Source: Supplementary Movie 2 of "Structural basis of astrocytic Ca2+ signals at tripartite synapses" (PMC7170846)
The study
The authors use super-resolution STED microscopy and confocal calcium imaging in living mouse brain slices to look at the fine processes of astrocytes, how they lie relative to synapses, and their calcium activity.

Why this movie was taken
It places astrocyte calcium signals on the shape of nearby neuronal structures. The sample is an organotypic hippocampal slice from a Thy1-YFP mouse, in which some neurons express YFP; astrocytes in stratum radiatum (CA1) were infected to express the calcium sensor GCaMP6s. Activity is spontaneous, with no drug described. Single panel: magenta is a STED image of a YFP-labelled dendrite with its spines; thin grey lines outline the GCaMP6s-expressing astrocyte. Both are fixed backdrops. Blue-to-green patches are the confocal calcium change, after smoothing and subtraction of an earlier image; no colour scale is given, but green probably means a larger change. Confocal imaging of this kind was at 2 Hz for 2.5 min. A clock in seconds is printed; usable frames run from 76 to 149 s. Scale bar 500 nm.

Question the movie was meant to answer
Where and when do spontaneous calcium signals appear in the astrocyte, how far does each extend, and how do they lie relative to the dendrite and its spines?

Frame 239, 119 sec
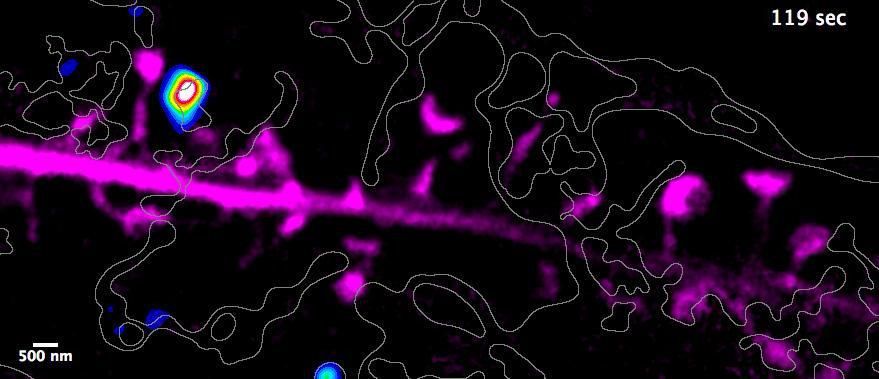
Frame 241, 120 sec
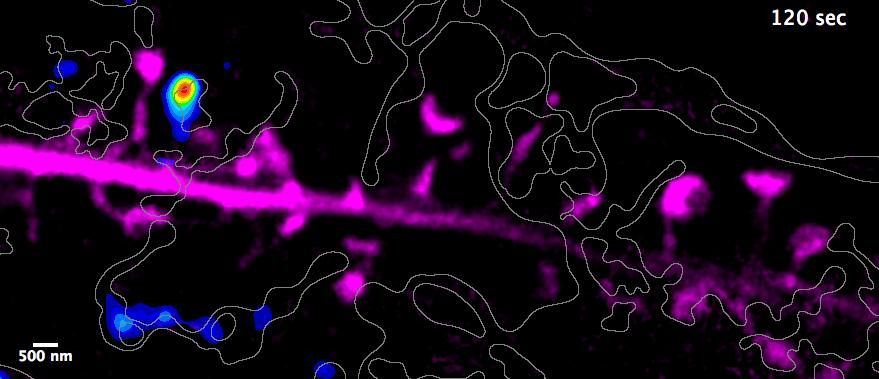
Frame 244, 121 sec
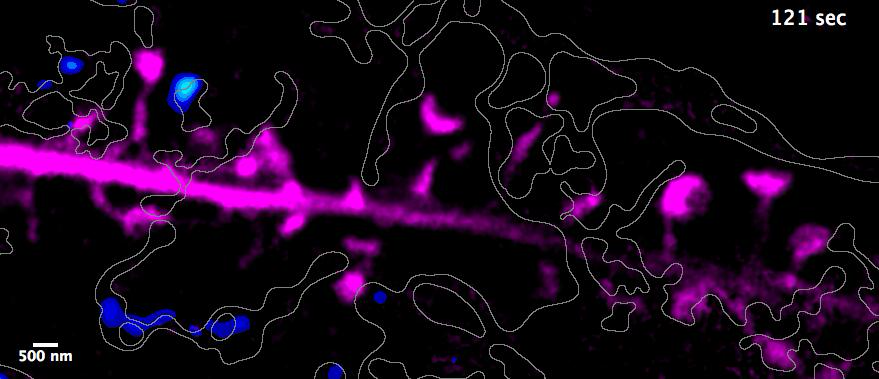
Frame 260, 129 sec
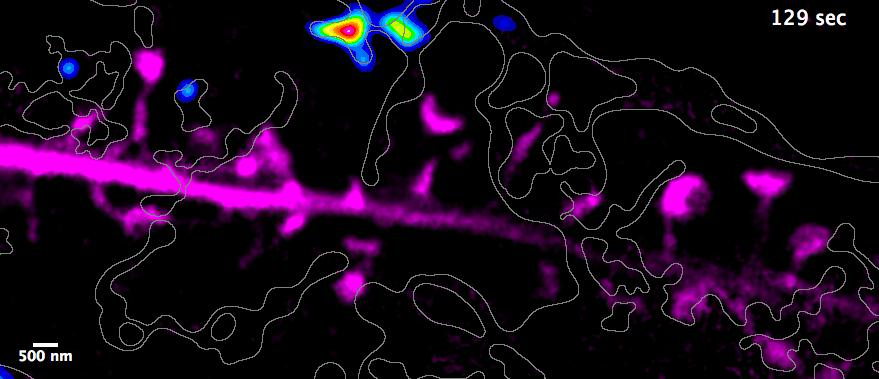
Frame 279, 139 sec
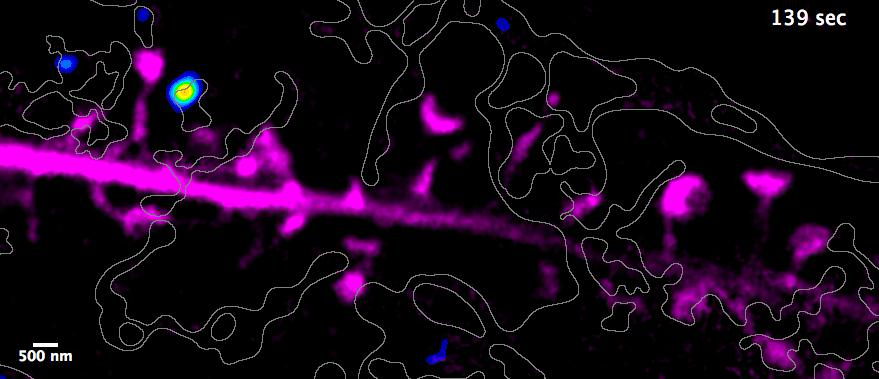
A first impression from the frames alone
Several astrocyte profiles around one spine become active in the same epoch. Seen: in the sampled frames the cap, the side compartment and the crossing point show no signal up to 118 s. At 119 s the side compartment fires strongly and a faint spot sits in the cap. The cap spot recurs at 122, 124, 126 and 128 s, earlier than the 131 s given in the notes, and continues to about 148 s. The crossing point lights at 120, 124 and 126 s. No signal bridges them in the plane. Inference: several astrocytic contacts around one spine may have been switched on together by input at that synapse, each with its own amplitude and duration, or they may join out of plane. This shared onset is more informative than the changing order of single brightenings. Caution: the cap and crossing signals sit at the lowest displayed level.

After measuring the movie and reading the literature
Neighbouring astrocyte spots light together, not spine-specific
Around 119 seconds two nearby astrocyte compartments brightened together, as they also had in the first 10 seconds, but the third compartment named had already become active and other spots away from the spine joined in, so this looks like the neighbour co-activity the paper already describes rather than one synapse switching on its own contacts.

Untested first: what drives these signals. No synaptic activity was recorded, and there is one recording only. The brightenings the reader listed are real; the story of three contacts switched on together at one spine is not supported.

Over the whole file, side and crossing were active before 119 s: the overlay shows the side at frames 12-31 and the crossing at 14-17. The reader's frames began at 153. Supplementary Movie 3 carries the same recording without subtraction of a pre-event image. There the side leaps from 4 to 251 over frames 237-239 and the crossing follows at 239-240. The cap instead steps at frames 211 and 233 and stays high while the side decays.

Counting events sharpens this. The side has four steps. The crossing joins three, one strongly and two weakly, but not the fourth at 139 s. Their timing agrees better than shifted copies do (p<0.005, also in the first 225 frames alone). The cap does not pass that test (p=0.17). Spill from the side cannot explain the crossing: brightness dips almost to background between them, and the large side event at 139 s brings no crossing step.

Is it one spine? Evidence points both ways. Sites stepping up at frames 236-242 number 6 of 84 and are concentrated locally (4 of 19 against 2 of 65, p=0.022), so this is not a field-wide rise. But the local four include the arm node among other spines, on the crossing's own profile, and an unoutlined process, and exclude the cap. The three named profiles share a step more than random triplets (p=0.007) but not clearly more than equally close ones (p=0.077). All of these sets were chosen after seeing the data.

Movie 2 also misleads in space. Calcium patches on the left lie 12-17 px, about 0.3 µm, left of where Movie 3 puts them relative to the dendrite, at five of five sites; on the right the error is 3-4 px. The cap signal is centred about 1 µm from the spine-head centre, at the far end of its profile.

The nearest known work is the source paper. It reports co-active perisynaptic nodes and 31% of 61 events clustered, within 2 s. Fig. 8b,c seems to show this field: side, arm and left compartment are plotted, cap and crossing are not (identification inferred). Figs 6, 7 and Supplementary Fig. 5 show node-to-node spread elsewhere. What is left is a modest pairing of two profiles in one recording, linked by an unknown route. I score it low.

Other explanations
1. Input at this one spine recruits its contacts (first reader), about 0.1. For: rising sites cluster locally (4/19 vs 2/65, p=0.022); triplet p=0.007 against random. Against: cap steps earlier and shows no significant coupling (p=0.17); arm and unoutlined sites are not contacts of this spine; 2 distant sites also rise; local-triplet p=0.077. Not excluded for side+crossing alone.
2. Spill of light from the bright side compartment, about 0.03. Against: dip to 11 between them, and the +120 side step at frame 279 brings no crossing step. Out-of-focus light from the broad process below the dendrite (z7-9) is not excluded.
3. Focus drift or field-wide rise, about 0.07 as main cause. For: field mean 2.2 -> 7.0 between frames 200 and 244; about 5 px magenta shift early to late. Against: one-frame onset, only 6 of 84 sites step then, a lower-right process falls.
4. YFP leak at the crossing, about 0.02: three dendrite controls (dend1-3) show no comparable step.
5. Chance overlap of busy sites, about 0.13. For: local p=0.077 and post hoc choice. Against: side-crossing shift test.

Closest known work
Nearest: PMC7170846 (opened; source). Same field and same class of event (co-active or clustered perisynaptic nodes, 31% of 61). Left as new: only that side and crossing pair at 3 of 4 side events in this one recording while the cap runs separately. PMC10013067 (opened at passages): node-shaft model in which nodes enhance neighbouring nodes; theory, no spine-resolved data. PMC6335263 (opened at passages): perisynaptic astrocyte calcium with single boutons in vivo; does not resolve several contacts per spine. PMC12730324 and PMC4632942 (abstracts only): leaflets around synapse clusters; coordinated spot-like spontaneous activity.

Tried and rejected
ROIs first placed at Movie 2 signal positions missed Movie 3 signals by about 13 px; a check traces superseded by a check. A control point (230,60) taken as empty was an unoutlined active site. All-three shared onset: rejected by cap steps. Spill: rejected by the dip and the frame-279 event. Drift alone and YFP leak: rejected. STED thresholding: uninformative. My own earlier wording of a group reaching 5 of 65 distant sites was too wide: only 2 of 65 step in the same epoch. Checks failed and were rerun in 19.

